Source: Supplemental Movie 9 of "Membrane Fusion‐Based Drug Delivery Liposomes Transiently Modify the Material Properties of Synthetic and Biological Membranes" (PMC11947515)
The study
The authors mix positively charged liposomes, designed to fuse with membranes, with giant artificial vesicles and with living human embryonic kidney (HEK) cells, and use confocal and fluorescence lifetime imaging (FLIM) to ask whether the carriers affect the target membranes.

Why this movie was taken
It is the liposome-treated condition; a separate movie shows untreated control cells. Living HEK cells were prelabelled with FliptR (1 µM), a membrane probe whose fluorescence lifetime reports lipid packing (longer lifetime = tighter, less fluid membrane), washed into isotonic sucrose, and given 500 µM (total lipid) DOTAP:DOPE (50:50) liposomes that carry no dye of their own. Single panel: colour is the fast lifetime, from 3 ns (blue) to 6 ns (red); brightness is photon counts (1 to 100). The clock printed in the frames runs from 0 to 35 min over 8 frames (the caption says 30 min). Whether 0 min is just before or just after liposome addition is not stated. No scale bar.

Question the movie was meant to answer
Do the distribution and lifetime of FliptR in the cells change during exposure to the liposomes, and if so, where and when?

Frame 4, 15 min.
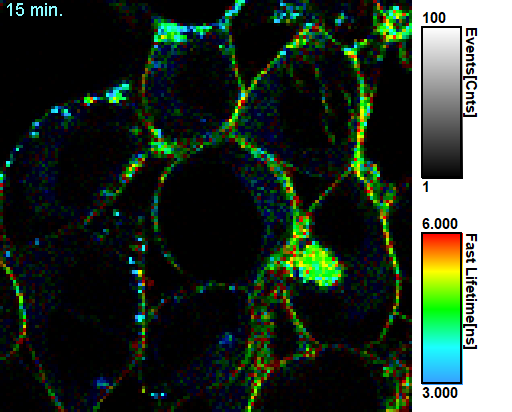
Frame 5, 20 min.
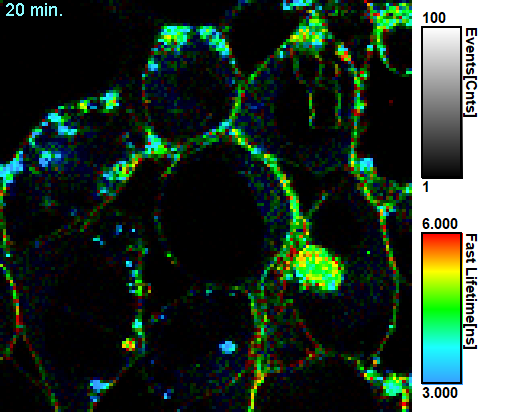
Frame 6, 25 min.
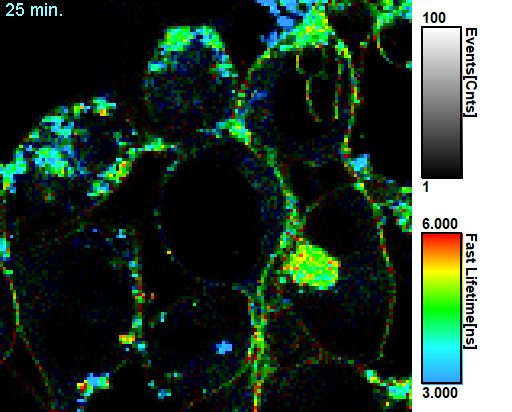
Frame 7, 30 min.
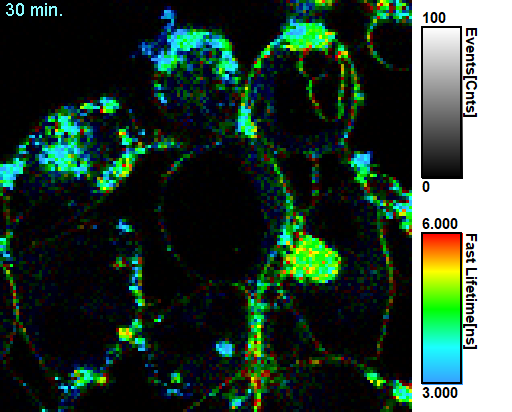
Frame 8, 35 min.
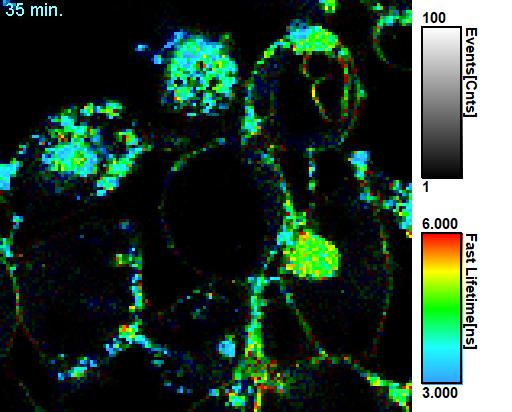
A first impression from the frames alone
Lifetimes of deposits and contacts converge from opposite sides toward about 3.5-4.2 ns. Seen: the inboard cluster begins near 3-3.5 ns at 20 min and reads about 3.3-4.3 ns from 25 min, and the lower cell's compact spot goes from about 3-3.4 to 3.2-3.7 ns. Meanwhile the band beneath the patch and the rounded cell's corner shorten to about 3.4-4.2 ns. Established: FliptR lifetime follows lipid packing, and liposomes holding only transferred probe should keep a fluid-lipid lifetime. Inference: lengthening of the deposits suggests that cell cholesterol and sphingolipid enter attached liposome lipid while fluid lipid enters the membrane, i.e. two-way lipid exchange over about 10-15 min. This would separate slow mixing from simple docking, a point the mean lifetime cannot resolve. Overlap of both lipid types within a pixel is the main alternative.

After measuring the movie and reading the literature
Converging membrane lifetimes: one deposit in seven
In one field of living cells given fusogenic liposomes, one of seven liposome-like deposits clearly moves to a longer probe lifetime while one of two examined cell contacts clearly shortens, so a general convergence, and the two-way lipid exchange read from it, are not supported.

The tests that would separate lipid exchange from overlap, decay analysis and labelled lipids, cannot be run on this movie, which keeps one mean lifetime per pixel. What can be tested is whether deposits lengthen while contacts shorten.

Counted over one field, they mostly do not. Of seven deposits, one clearly lengthens from 20 to 35 min (the inboard patch, +0.33 ns), one clearly shortens (the cap of the rounded cell, -0.16), and five are unresolved, two of those leaning upward and two downward. Of two contacts, the band shortens (-0.26) and the corner is unresolved. A bright reference structure is unchanged, and untreated cells stay at 5.18-5.20 ns without short-lifetime pixels.

The display matters, though it is not the whole story. Photon count is subtracted from the lifetime colour, so dim deposits look too short and seem to lengthen as they brighten. When I injected known lifetimes at real counts, the corrected fit recovered them, whereas hue alone was off by up to about 0.25 ns; hue enlarges the inboard step without creating it. The 15 min frame repeats the 5 min frame.

Growth explains much of the rest. The compact spot's average rises, but its brightest pixels read 3.40, 3.20, 3.42 and 3.37 ns, while a widening rim reaches 3.83. The inboard patch enlarges about fourfold, its shortest neighbourhoods stay near 3.4 ns, and at 35 min it is more uneven than chance. That fits added or overlapping material better than a shift of the whole deposit.

Several measurements oppose this reading. The inboard step survives correction. Pixels already bright in that patch are longer than new ones in three of three frames, clearly so only at 35 min. The compact core rises by 0.17 ns from 25 to 35 min, and its 20-to-35-min interval still allows a rise of 0.19. Uptake of cell lipid by some deposits therefore remains possible, at about 12%.

The paper already reports fluidisation of the plasma membrane and short-lifetime deposits, and says that packing in model vesicles moves between the values of membrane and liposome (Fig. 6). It follows no single deposit. Its supplementary figures could not be displayed; I read their legends. The nearest other paper I opened infers lipid uptake by carriers inside cells from flipper lifetimes, in the opposite direction.

What is seen is one patch stepping up and one contact going down in a single field. Convergence as a general behaviour, and exchange as its cause, are not supported.

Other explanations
1. Two-way lipid exchange (about 12%). For: inboard step, older-longer pixels in that patch, compact core rise from 25 to 35 min; off-cell strands stay short (medians 3.3-3.4 ns, 13-31 pixels). Against: not general across deposits; compact core back at its 20-min value by 35 min; the inboard birth spot returns to 3.50.
2. Movement or focus change bringing other material into the section (about 13% as sole cause; also part of the main reading). For: deposits and the cell change shape between frames; at 10 min the ball is dimmer and reads 4.32. Against: ball steady from 20 min.
3. Display bias alone: rejected for the inboard rise, since equal lifetimes would give only about +0.05 to +0.13 ns by hue.
4. Detector pile-up: shortens bright signals, so it cannot lengthen brightening deposits (established knowledge); ball stable.
5. One-way fluidisation of contacts (for the shortening half): likely at least in part and the authors' view; overlay by deposits not excluded.

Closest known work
Nearest opened besides the source: PMC12478204 (passages): flipper-labelled phosphorothioate liposomes in HK cells fall from about 4.5 ns to about 3.2 ns inside, read as uptake of disordering cell lipids. Same idea, a carrier's flipper lifetime reporting lipid gained from the cell; differs in ordered carriers, opposite direction, and probe built into the carrier.
Source PMC11947515 (opened): PM fluidisation in cells and intermediate packing after fusion in GUVs.
PMC5855568, PMC6669649, PMC5339690: search abstracts only, on DOTAP/PE fusion with cells or lipid mixing assays.
Left as new: only the step in one inboard patch in one cell, cause unknown.

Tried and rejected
Plain hue decoding (biased). 15 min as a time point (duplicate). Whole-field pixel age: no clear rise of lifetime with age from 25 min; at 20 min, before-seen pixels read longer (4.48 vs 4.33 median), but this mixes contacts with deposits and is not registered for movement. Patch unevenness beat the null at 25 and 35 min, not at 20 or 30; the ball also beat it at 20 and 25 min, so the test is only supporting. Counts clip at 100, limiting noise modelling.

